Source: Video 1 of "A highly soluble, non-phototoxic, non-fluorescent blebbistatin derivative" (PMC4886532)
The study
The authors made para-aminoblebbistatin (AmBleb), a chemical derivative of the myosin II inhibitor blebbistatin (Bleb), and compare it with Bleb and an earlier derivative, para-nitroblebbistatin (NBleb), on purified myosins, cultured cells and live zebrafish.

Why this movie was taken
It is part of the tests on skeletal muscle in living fish. Single zebrafish, 6 days post fertilization, each sit in a 50 µl drop of E3 medium on a plastic plate. A custom-made device gives one tap of standardized strength to the surface, a stimulus used to evoke the fast escape (C-start) reflex. Four labelled panels, left to right: Control (no inhibitor), Bleb, NBleb, AmBleb, with 20 µM inhibitor and after 1 hour of incubation. Greyscale camera images, no fluorescent marker used. Recorded at 500 frames per second for 2 s; the file has 156 frames, about 104 distinct, so the real time between its frames is not certain. The moment of the tap is not stated. No scale bar or clock.

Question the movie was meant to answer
How does the fish in each panel respond to the tap, and does the response differ between the treatments?

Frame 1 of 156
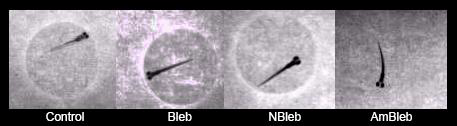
Each panel holds one zebrafish larva whose escape circuit runs from ear to trunk muscle. In larval zebrafish generally, a tap excites hair cells of the inner ear. Their afferents fire the Mauthner cell, a large hindbrain neuron whose axon crosses the midline and drives motor neurons along the opposite side of the trunk. Fast myotomal muscle on that side then shortens almost at once, bending the body into a C within about 10-20 ms of the stimulus, before a counter-bend and swimming carry the fish away.

The force comes from skeletal muscle myosin II cycling on actin. Blebbistatin is known to hold myosin in a weakly actin-bound state by slowing phosphate release, so the tap asks whether enough of each inhibitor has reached the muscle to block contraction. A missing response alone could also reflect failed sensing, failed neural transmission or general toxicity.

For now no larva shows a C-bend: the Control, Bleb and NBleb trunks lie nearly straight behind the darkly pigmented eyes, while the AmBleb trunk curves gently, perhaps a resting posture or an altered body shape. One frame cannot distinguish a resting fish from a paralysed one; the response to the tap must do that.

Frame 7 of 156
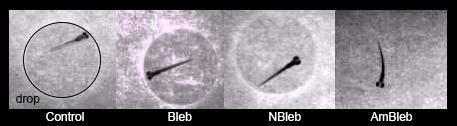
No larva has moved: all four trunks and heads keep the pose they had in the first frame, including the gentle bend of the AmBleb fish, so no escape reflex has begun in any panel. The one addition is the authors' outline of the drop around the Control larva, which shows the small pool of E3 that confines the fish and through which it could swim if its trunk muscle fired.

This stillness says little about myosin. The untreated Control is as motionless as the treated fish, and 6-day larvae generally rest between short swim bouts. The background grain also looks unchanged beneath the outline, so this is probably a held image for labelling, with little or no real time passing. The unchanged AmBleb curve therefore cannot yet be assigned to resting posture, muscle tone or drug effect.

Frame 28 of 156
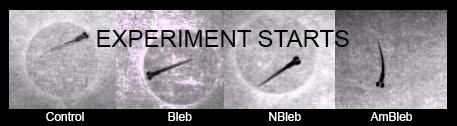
All four larvae still hold their starting poses, so no trunk muscle has visibly contracted and no escape reflex has begun. The Bleb fish keeps the same straight line from eyes to tail tip, and the AmBleb fish keeps its gentle bend. The background grain around the Bleb larva also repeats, which supports the earlier reading of a held image, so this stillness is not evidence of paralysis or of sustained rest.

The authors' caption announces the start of the experiment, but it does not show that the tap has landed, and no larva has reacted. These poses therefore serve as the baseline for each fish. Active bending should change the curvature of the trunk, whereas a fish merely carried by a jolt of the drop would shift or rotate with its body shape unchanged. That distinction will matter for judging whether myosin is still producing force in the treated larvae.

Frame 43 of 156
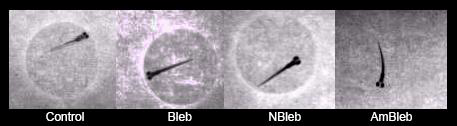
All four larvae remain in their starting poses, with no trunk bend, head turn or displacement, so no escape reflex has begun in any panel. The Control larva, whose muscle myosin is uninhibited, is as still as the treated fish, so this interval shows no drug effect and gives no sign that the tap has reached the animals. The background pattern around the Bleb fish again repeats, so little or no real time may have passed.

With the caption gone, the Bleb larva can be seen resting with its head close to the edge of its drop. That edge could hinder a forward swim, but a working trunk should still be able to bend. For this fish, curvature of the body will therefore be a better sign of myosin-driven contraction than distance travelled.

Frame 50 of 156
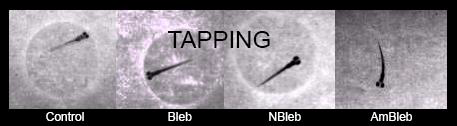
The tap is now announced, and its jolt is probably just reaching the drops, but no larva has yet answered it: all four trunks keep their starting curvature and no head has turned or shifted. Fine background grain flickers from frame to frame around the unmoving fish before the caption appears, so real camera time is now passing and the larvae are truly at rest before the stimulus. The AmBleb bend looks like a steady posture at this stage.

In the image under the caption the rim of the NBleb drop, and more faintly that of the Control drop, already looks disturbed. Shaking of the water without a change in body shape is what a tap should do before any muscle acts: a larva still needs several milliseconds for hair cells, the Mauthner cell and motor neurons to fire and for muscle to build force. With the uninhibited Control still straight, this stillness is not evidence of myosin inhibition. The Control's first bend, if it comes, will be the reference for the treated fish.

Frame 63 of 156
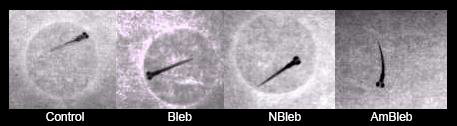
The larvae still show no muscle response, but the tap has probably arrived: as the caption clears, the rim of the Control drop is disturbed around most of its circumference while the Control fish inside keeps its straight pose. All four fish hold the head position and trunk curvature they had before, including the AmBleb bend, and the Bleb tail tip still lies in line with its trunk.

The stillness says little about myosin, because the captioned picture is a single held image and almost no real time has passed. In other larval zebrafish, short-latency startles begin about 5 ms after the stimulus on average, and a slower class follows at about 28 ms (PMC3281131). A Control that is still straight when its drop begins to shake is therefore expected, not a failure to respond. Shaken water with an unchanged body shape is also what a passive jolt looks like, which gives the baseline for separating transport of a fish from active bending.

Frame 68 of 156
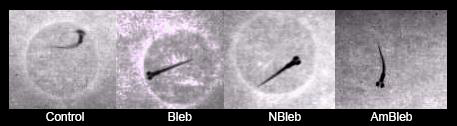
The Control larva has begun its escape: trunk muscle on one side is shortening and throwing the body into a C-bend. The fish is straight at first, the head starts to turn by frame 66, and by the end the front of the body has swung steeply round while the tail still trails behind. The eyes smear because the head rotates during the exposure. The trunk changes curvature, so this is active, myosin-driven bending and not passive transport. The turn starts about three frames after this drop's rim first shakes; if those are consecutive 2 ms camera frames, that is about 6 ms, which fits a Mauthner-type short-latency startle (mean 5.3 ms in PMC3281131).

The AmBleb larva also begins to move: its mid-trunk bows outward by a little over 1% of body length by frame 68, starting at nearly the same frame as the Control, with the head still. The Bleb and NBleb larvae stay straight although the rims of their drops are shaken within a few frames of the Control's, so the tap has probably reached them too. That is the first difference between treatments and is consistent with blocked contraction.

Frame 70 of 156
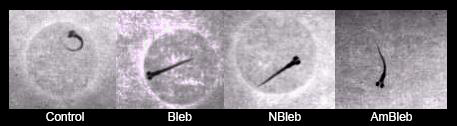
The Control larva is completing the C-bend: contraction on the concave side has now drawn in the tail as well as the front of the trunk, closing the body into an almost complete ring. The head keeps turning back toward the tail, while the hind trunk, nearly straight at the start of this interval, curls in within two frames. The bend thus reaches the tail after the front, probably from the head-to-tail order of motor neuron firing plus water drag on the tail. So tight a curl needs strong shortening of fast muscle on one side, with the opposite side silenced, as crossed inhibition does in the Mauthner circuit.

The AmBleb larva's bend deepens further, its mid-trunk bowing outward and tail tip swinging the other way while the head stays put. It runs alongside the Control's C-bend, so it is probably a weak active answer to the same tap and not just a posture. The Bleb and NBleb larvae remain straight even as the Bleb drop's rim visibly shakes, which makes a tap that never arrived an unlikely reason for their stillness.

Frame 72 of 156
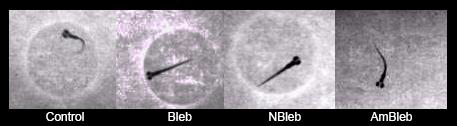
The Control larva is leaving the C-bend and entering the propulsive stage of its escape. The ring is still nearly closed at first, then the front trunk straightens while the sharpest curve shifts into the hind body, leaving the tail as a trailing hook. The head's turn toward the tail ends and appears to reverse slightly as it moves forward. This tailward-travelling bend pushes water back. Fast muscle on the opposite side is probably now shortening while the first side relaxes, although elastic recoil may help. Uninhibited myosin can thus both build force and release it within a few frames.

The AmBleb larva's bend keeps deepening: its tail tip swings farther to the same side and its mid-trunk now bows outward by about 4-5% of body length around a stationary head. The bend is far smaller than the Control's but builds over a similar number of frames, so it looks weak more than slow. This supports an active contraction, perhaps from incompletely inhibited myosin, though water movement acting on the tail is not excluded. The Bleb and NBleb larvae look straight, while the NBleb drop's rim shakes again; any displacement of their trunks is no more than about 1% of body length and could come from the moving water.

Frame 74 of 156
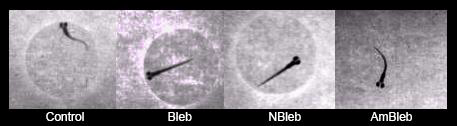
The Control larva is now making its counter-bend: fast muscle on the side opposite the original C is shortening in the front trunk. The head swings back against its first turn and drives forward to the edge of the drop, while the tail hook opens and trails. The body ends as an S, with the front trunk bent to the new side and the hind body still slightly curved the old way. Elastic recoil alone would be expected only to straighten the trunk, so this reversed curve makes active contraction on the second side much more likely. Drive has probably crossed the spinal cord, and each wave runs from head to tail.

The AmBleb larva's bend deepens a little more and reaches about its greatest depth, its tail tip drawing closer to the still head, with no reversal. The most displaced part of its trunk has shifted tailward since the bend began, as an active bend does, which favours weak contraction over passive bending. The Bleb and NBleb larvae show no bend visible by eye. Their drops have been shaken, so this is consistent with blocked muscle, although failed sensing or neural drive would look the same.

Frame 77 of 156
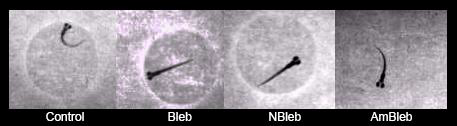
The Control larva is carrying its counter-bend through to the tail: fast muscle on the second side, already shortened in the front trunk, is now probably recruited in progressively more posterior myotomes. The trailing hook of the first bend flattens, then the hind body curls the new way. The S thus becomes one smooth C opposite to the original, while the head rotates toward its concave side. Near-complete reversal of the tail further weakens a purely elastic explanation. The head gains little ground, probably because the drop edge resists it, so the stroke appears mainly as turning and tail sweep.

The AmBleb larva's bend passes its peak: the mid-trunk bows less around a still head and the tail tip begins to ease back, while the trunk just ahead of the tail bows a little more. The bend is thus running off tailward as it fades, as a weak active wave would, without a visible counter-bend. The Bleb and NBleb larvae stay straight to the eye; a mid-trunk shift of about 1% of body length in the NBleb fish is too small to tell from carriage or distortion by the shaking drop.

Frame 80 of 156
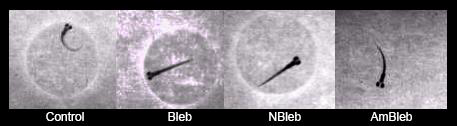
The Control larva has finished its fast counter-bend, and its second-side muscle is now holding or slowly releasing the C instead of starting another stroke. The last straight part of the tail curls in first, so the bend has run to the tail tip. The hind trunk then sinks slightly away from the head and the loop widens a little, with the head almost still at the drop edge. Such slow change after the rapid strokes suggests that motor drive is fading or that water and the drop's edge resist the body; no bend to the opposite side has started.

The AmBleb larva's trunk keeps opening, its tail tip moving slowly away from the stationary head. This strengthens the reading of a weak bend that peaked and is relaxing, although elastic recoil and passive water movement remain possible. The Bleb and NBleb larvae still show no bend.

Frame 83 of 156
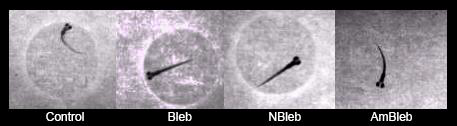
The Control larva is releasing its counter-bend: the second-side muscle is probably relaxing, and the body is uncurling without a new stroke. The tail tip loses its inward curl first, then the hind trunk opens into a nearly straight line, while the front trunk stays curved behind a head that hardly moves. An active stroke to the other side would be expected to begin in the front trunk and travel tailward, as both earlier bends did. This slower opening, led by the tail, better fits fading motor drive with elastic recoil, although weak opposite-side activity in the hind body is possible. It favours release over holding.

The AmBleb larva's opening has nearly stopped short of its starting pose: any further change in its gentle curve is no larger than the flicker between frames, and no counter-bend follows. The Bleb and NBleb larvae remain straight, still consistent with blocked contraction after a tap that shook their drops.

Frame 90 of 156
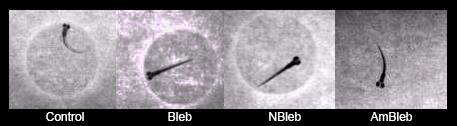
The Control larva is bending again after its partial release, so its motor drive has not simply faded. The hind trunk and tail stay open at first, then curl back toward the counter-bend's concave side, the tail tip rising into a hook over the last few frames. Meanwhile the head turns slowly the other way and the front trunk straightens a little, so curvature is moving into the hind body. This corrects my view of the previous interval as the start of a mainly passive relaxation, because recoil should not re-curl an opening tail. It probably reflects a slower swimming cycle: opposite-side muscle begins to turn the front while posterior muscle on the second side shortens, or the tail lags through water drag. The drop edge may also push on the head.

The AmBleb larva holds its gentle curve without a second bend, and the Bleb and NBleb larvae remain straight. The Control's continued activity sharpens this contrast, since the drops in the Bleb and NBleb panels were shaken within a few frames of the Control's.

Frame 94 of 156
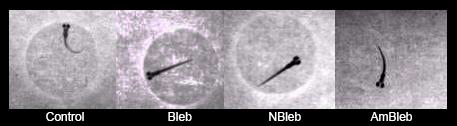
The Control larva continues the slower bending cycle. Its front trunk straightens further as the remaining curvature shifts into the hind body, where the tail draws in toward the concave side as a tighter hook. Over these frames the head turns gradually until it lies in line with the front trunk, although it stays at the drop edge. This steady head-to-tail progression supports the slow swimming cycle proposed in the last note. Muscle opposite the second bend is probably becoming active in the front trunk, while posterior muscle on the second side is still shortening or the tail lags through water drag. The front trunk has not clearly curved to the new side, so its straightening could still be relaxation with elastic recoil or pressure from the drop edge.

The AmBleb larva keeps its gentle curve, and the Bleb and NBleb larvae remain straight. None shows a repeated bending cycle, consistent with impaired contraction, but stillness alone cannot place the block in muscle.

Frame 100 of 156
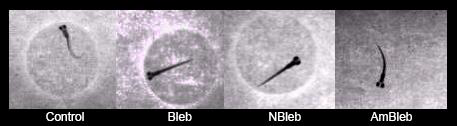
The Control larva is starting another bend to its original side, with muscle opposite the second bend now probably shortening in the front trunk. The trunk first straightens behind the head while the tail tightens into a hook. The head then turns away from the hook's concave side, faster in the last few frames, and the front trunk takes a slight curve to the new side as the hook begins to open. The body becomes a shallow S, as it did when the first counter-bend began. This reversal in front makes relaxation and recoil alone less likely, which were still open in the last note, although the head sliding along the drop edge could add to the turn. Alternating left-right drive, and the myosin that answers it, therefore continue beyond the initial escape strokes.

The AmBleb larva still holds its gentle curve, and the Bleb and NBleb larvae remain straight, with no alternating bends in any of the three.

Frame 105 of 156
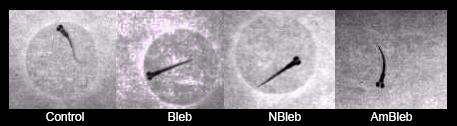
The Control larva is carrying the new bend toward its original side, with muscle there probably still shortening in the front trunk while the previous bend travels out toward the tail tip. The head keeps turning away from the hook's concave side, gradually and without a sudden jump, and the slight curve behind it becomes clearer, so the shallow S of the last note is better defined. Meanwhile the mid-trunk straightens and the hook moves back along the body, shrinking to the last part of the tail. An advancing front bend with an old bend leaving behind it is the pattern of a swimming wave, and supports active alternation over simple recoil. The head slips a little sideways along the drop edge, so contact there may still add to the turn, and the tail's lag may be partly water drag.

The AmBleb larva's remaining bow begins to ease very slightly and the Bleb and NBleb larvae stay straight. None shows a comparable wave, still without saying where the block lies.

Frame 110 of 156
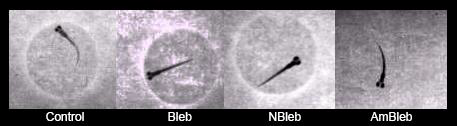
The Control larva has carried its third bend through to the tail: muscle on the original side, first active in the front trunk, has probably been recruited in progressively more posterior myotomes. The old hook opens until the tail is almost straight, then the hind body curls to the opposite side, turning the shallow S into a single C. The front trunk straightens again as the curve moves behind it, so the wave is already leaving the front. Full tail reversal repeats what the first counter-bend did, and recoil alone would be expected only to straighten the hook, so active alternation is now the better reading, with water drag probably adding to the tail's lag. The head turns slightly further but gains almost no ground, so little of this stroke becomes forward travel at the drop edge.

The AmBleb larva's tail eases back by about 2% of body length, a slow smooth recovery of its single bend that fits relaxation better than a new stroke. The Bleb and NBleb larvae stay straight. The Control's myosin has now powered repeated left-right cycles that none of the treated fish shows.

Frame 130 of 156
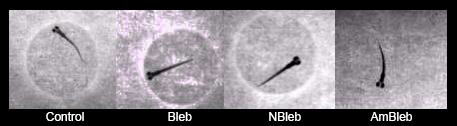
The Control larva has moved from large escape bends to smaller swimming strokes, with left-right muscle activity continuing mainly in the hind body. The third bend runs off the tail tip while the mid-trunk begins to curve the opposite way. The tail then sweeps across and curls to the second side. Before that hook has left the tip, the trunk ahead of it bends gently back to the original side. Each new bend starts ahead of the old one, so this is a tailward-travelling wave, which recoil alone would not repeat.

The head barely turns, unlike in the C-bend. In larval zebrafish generally, slow swims confine contraction mostly to the trunk behind the swim bladder and keep the head stable (PMC8921517), and recruit fewer motor neurons than escapes (PMC5499942), so drive has probably weakened since the escape. Contact with the drop edge may also restrain the head, and the fish gains almost no ground.

The AmBleb larva keeps easing slowly toward its starting curve and the Bleb and NBleb larvae stay straight; none joins in this sustained swimming.

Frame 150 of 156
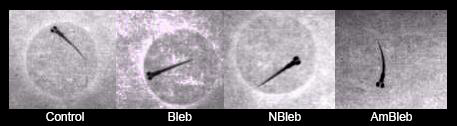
The Control larva's swimming is winding down: left-right drive to the hind-body muscle is probably weakening, so the strokes are shrinking. The tail first deepens its hook to the original side, then this bend slides to the tip and the body straightens. A shallower curl to the second side follows, with the tail turned off the trunk line by only about half as much as in the previous second-side stroke, and the trunk ends nearly straight with only a slight curve back toward the original side in the hind body. Alternation therefore continues at reduced amplitude, as expected near the end of a swim bout. Muscle fatigue is less likely after so few strokes, and the head, still at the drop edge, barely turns.

The Bleb and NBleb larvae remain straight, and the AmBleb larva, now close to its starting pose, does not join the rhythm. The contrast now spans the Control's escape and much of its swimming, with AmBleb's single weak bend the only clear change of body shape among the treated fish. This fits inhibited muscle myosin, strongly but incompletely in AmBleb if that bend was active. Without muscle-force or nerve recordings, however, failed sensing, neural effects or toxicity remain possible, and this is one fish per treatment.

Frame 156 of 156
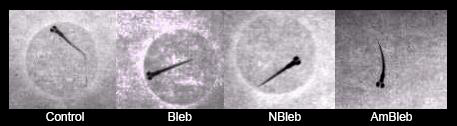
The Control larva is still swimming as the record ends: muscle on the original side is probably shortening in the hind body for another small tail stroke. The slight hind-body curve left in the last note grows over a few frames into a clear bend, turning the tail sharply off the line of the trunk, while the head and front trunk hardly move. The tail's full reach is uncertain because it blends into faint background marks. Same-side strokes have peaked about 21-22 frames apart; if these are consecutive 2 ms camera frames the beat is about 23 per second, within the 20-30 Hz burst range recorded for fictive slow swims in larval zebrafish (PMC5499942). This stroke does not look clearly weaker than the last one, so my claim that the bout is winding down is less secure.

The Bleb and NBleb larvae remain straight and the AmBleb larva keeps its curve. Only the Control showed an escape followed by swimming; AmBleb showed at most one weak bend. This is consistent with all three inhibitors suppressing muscle myosin, but the movie alone cannot exclude sensory, neural or toxic effects, or rank their potency.

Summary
In larval zebrafish generally, a tap excites inner-ear hair cells. These can drive a Mauthner neuron and opposite-side motor neurons, and myosin II in fast trunk muscle then bends the body into a C. Times are file frames; frames 1-43 and 50-62 are held images in which no real time passes.

All four larvae hold their poses at first. The drop rims then shake, from about frame 63 in the Control, 64 in NBleb and 66-69 in Bleb, so the tap reached these drops at nearly the same point. The AmBleb drop's rim is out of view. The Control starts its C-bend at frame 66, about three frames after its rim shakes, and closes almost into a ring by 70-71. It then makes a counter-bend (73-80), which partly opens and re-curls (81-98). A slower bend back to the original side follows (100-111), then smaller, tail-weighted swimming strokes that continue to frame 156. By then the head has moved along the drop edge and the fish faces a very different direction.

The Bleb and NBleb larvae never visibly bend; their trunks shift by no more than about 1% of body length while the drops shake. The AmBleb larva's existing curve deepens from frame 66-68 to a peak at 73-74, bowing the trunk by about 5% of body length. It partly opens by 80, holds until about 102, then recovers slowly to near its starting pose.

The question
The movie answers largely for behaviour, only partly for cause. Only the Control shows a C-bend, counter-bend and swimming (66-156). Bleb and NBleb show no clear response although their drops were shaken, so a missed tap is unlikely. AmBleb shows one weak bend without alternation, starting at nearly the same frame as the Control's escape.

This fits all three inhibitors suppressing trunk muscle myosin, but does not prove it. Failed sensing, neural effects or toxicity could also stop movement. No inactive-analogue or washout control appears. In the paper's heart movie, motion in the heart region is also lower after each inhibitor, which fits muscle exposure, though the views before and after differ. With one fish per treatment, the tap movie cannot rank potency; AmBleb's small bend does not establish that it is weaker.

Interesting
1. AmBleb's bend starts with the Control's escape, takes only slightly longer to peak, and its apex moves tailward before a much slower recovery. This looks like a motor command reaching muscle with residual force, followed by relaxation and elastic return. Confidence is moderate, because water movement could still contribute. The NBleb trunk's shift of about 1% of body length (frames 72-77) may be the same thing at the limit of detection, or carriage and distortion by the shaking drop. Test with motor nerve recording or muscle calcium imaging during taps, plus dead or curare-treated larvae.

2. The Control shifts from whole-body bends to tail-weighted strokes with little head turning. If live frames are consecutive 2 ms camera frames, the escape latency is about 6 ms and the later beat about 23 Hz. Published values are 5.3 ms for short-latency startles (PMC3281131) and 20-30 Hz for fictive slow swims (PMC5499942). That agreement suggests that the live part runs without skipped frames and that drive passes from escape to slow-swim circuits. I am confident of the shift but less sure of its cause, since the drop edge may restrain the head. Test in a larger pool with known frame times and with spinal calcium imaging.

3. The AmBleb larva is curved before any response. This could be residual one-sided tone, body shape or posture. Longer AmBleb treatment of embryos gives a slight dorsal tail curve (PMC7645368), but here both eyes show from above, so this is a sideways bend. Confidence is low with one fish. Test by measuring many larvae before treatment, during it and after washout.

